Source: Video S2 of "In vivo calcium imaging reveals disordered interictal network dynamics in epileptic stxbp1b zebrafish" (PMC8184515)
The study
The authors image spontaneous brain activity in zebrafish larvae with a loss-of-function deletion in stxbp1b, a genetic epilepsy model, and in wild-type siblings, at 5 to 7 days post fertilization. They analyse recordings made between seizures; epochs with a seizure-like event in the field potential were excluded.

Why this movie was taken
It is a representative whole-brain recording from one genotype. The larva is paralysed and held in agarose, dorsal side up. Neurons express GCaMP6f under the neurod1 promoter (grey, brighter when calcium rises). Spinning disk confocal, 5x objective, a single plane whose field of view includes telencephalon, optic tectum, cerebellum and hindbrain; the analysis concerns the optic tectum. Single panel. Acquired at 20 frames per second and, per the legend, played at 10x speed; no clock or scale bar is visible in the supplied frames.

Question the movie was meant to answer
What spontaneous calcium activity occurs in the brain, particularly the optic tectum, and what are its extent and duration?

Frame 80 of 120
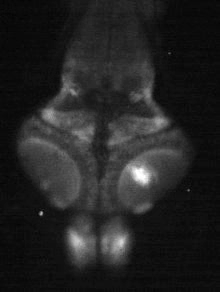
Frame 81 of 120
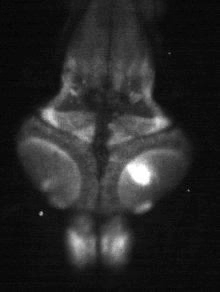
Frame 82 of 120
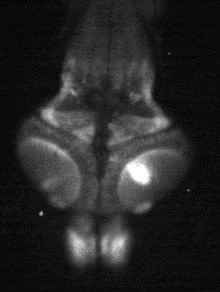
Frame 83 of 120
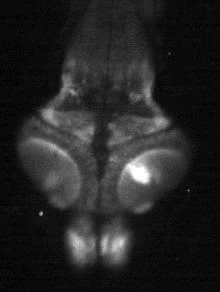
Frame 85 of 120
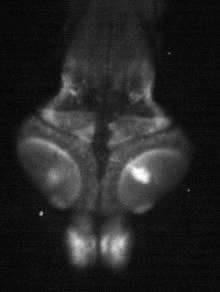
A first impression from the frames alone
One large tectal burst is embedded in a brain-wide event between seizures, and the forebrain peaks last. Frames: the tectal focus goes from baseline at 79 to saturated at 80. At 81 the hindbrain columns, cerebellum and telencephalon all rise. The hindbrain and cerebellum fall from 82, while the telencephalon keeps rising and is still high at 90. None of the other tectal bursts has a comparably strong wide response. Inference: this could be a motor command without movement in the paralysed larva, an arousal-like event, or an interictal network discharge. Hindbrain before forebrain does not match the anterior-to-posterior spread described for drug-induced larval seizures in the work cited in the notes. The hindbrain was already faintly brighter at 80, so the source is unresolved.

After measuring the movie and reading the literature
One published tectal burst was actually brain-wide
In one recording of one epilepsy-mutant zebrafish larva, the largest of 8 tectal bursts, which the paper uses as its example of a local event, came with a brief hindbrain and cerebellar activation and a longer forebrain one; the other 7 did not, and the cause is untested.

What cannot be tested comes first: there is one event, in one fish, without motor nerve recording. Cause and direction are open.

The first reader was right about the pixels. A tectal focus ignites at frame 80 and one frame later half of all non-tectal brain pixels exceed five robust SD, against under one percent otherwise. Hindbrain columns rise 60-77%, cerebellum and eminentia granularis 25-36%, and telencephalon joins. Bead, midline and registration argue against stray light and movement. Only 1 of 8 tectal bursts does this; the second largest is borderline.

The movie can be tied to the paper. Eight burst times match Fig. 2B almost exactly, giving 0.5 s per frame, and the active-pixel maps match 'Episode 2' of Fig. 2D. The animal is therefore the 6 dpf mutant, and the flat midbrain field potential for the event is already published. The authors analysed only tectum, and used the flat potential to argue that cascades are not widespread activation. Their example cascade has widespread company. But it resembles the roughly 7 s outlier in Figs 3B and 4B, so it may be exceptional.

The order claim is weaker. Hindbrain, cerebellum and telencephalon all rise fastest at frame 81. Most hindbrain signal falls in one half-second bin, while telencephalon stays active for several seconds, whichever decay constant is assumed. The forebrain peaks later in three of four regions because it stays active. Many telencephalic pixels do cross threshold later, so a short lag remains possible, but no conflict with the anterior-to-posterior seizure order follows.

The wild-type sibling shows two weak hindbrain, eminentia and cerebellar events without a large tectal burst, and 0 of its 10 tectal bursts has a hindbrain response. The hindbrain-to-cerebellum map resembles the mutant event above the non-event range, also after correcting for brightness; within hindbrain alone only frame 86 does. The mutant 20x movie has tectal bursts without a cerebellar response, though its sampling is coarse.

Known links of hindbrain and cerebellum to spontaneous fictive swimming, and of tectal assemblies to tail flips, make a motor or arousal event in a paralysed fish my first choice, at about even odds. An interictal network event is a close rival: the mutant response is several times larger and the forebrain part outlasts a single swim.

What remains is a real, unreported part of one published episode and a caution about calling that episode local. It supports no claim about mutants in general.

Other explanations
1. Interictal epileptiform network event recruiting the brain: about 35%. For: the largest, longest tectal burst, in a mutant; its focus is ahead of most pixels by one sample (<=0.5 s), and source Fig. 2D also shows the focus alone at 0.4 s and other tectal sites at 0.8 s; outsized hindbrain response. Against: flat LFP, though one electrode is weak evidence; 7 of 8 bursts here, and the mmc4 mutant bursts, lack a clear wide response; hindbrain already slightly raised at 80, so the source is open.
2. Unlogged external stimulus: about 12%. For: bilateral, near-synchronous onset and a small focus in the opposite tectum at 80. Against: no flash in bead or background; strongly one-sided focus. Cannot be excluded.
3. Motion, focus shift, stray light, display: about 3%. Against: bead, midline, background, registration.
4. Reversed propagation (hindbrain before forebrain): not supported. Steepest rise is in the same 0.5 s sample. Against my reading, more telencephalic than hindbrain pixels cross threshold at 82 or later; lower signal-to-noise can produce this, and a lag below 0.5 s is possible. The PTZ study measured relative lags at 20-30 Hz in ictal events, so the orders cannot be compared.

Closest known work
PMC8184515 (opened): same recording, tectal part and LFP only.
PMC6424556 (opened, passages; same lab): nearest other work. Brain-wide activation at 5x in PTZ seizures, anterior-to-posterior; large transients not seen in 9 controls; 4-AP gives short low-amplitude cerebellum/hindbrain transients. Differs: drug-induced, ictal LFP; here genetic, flat LFP, order unresolved.
PMC4841782 (opened, passages): brain-wide map of spontaneous fictive swimming, including hindbrain, cerebellum, habenula, tegmentum. Differs: nerve recording, no giant tectal burst.
PMC6021757 (opened, passages; review): some spontaneous tectal assemblies precede tail flips. Differs: healthy, tectum only.
PMC6707163 (abstract only): local preictal synchrony before generalized seizures.
Left as new: one documented case in which a published interictal tectal cascade in a genetic epilepsy larva has an unreported hindbrain, cerebellar and telencephalic part. Search covered openly licensed titles and abstracts only.

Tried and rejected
Stray light, movement, focus shift: rejected. 'Every large tectal burst has a wide response': rejected, 1 of 8 here and 0 of 10 in WT. Hindbrain-to-forebrain propagation: not resolved at 0.5 s. Absence from WT as a genotype test: failed, weaker events exist, so no genotype claim is made. WT frame 45 was dropped as an independent event: hindbrain stays below z 4 and the background is raised there. Hindbrain-only map match at frames 55-56: not above the non-event range. Cerebellar coupling in mmc3 and mmc4: none found, without a positive control. The telencephalic maximum at 89-90 coincides with a background offset; little weight on that frame.

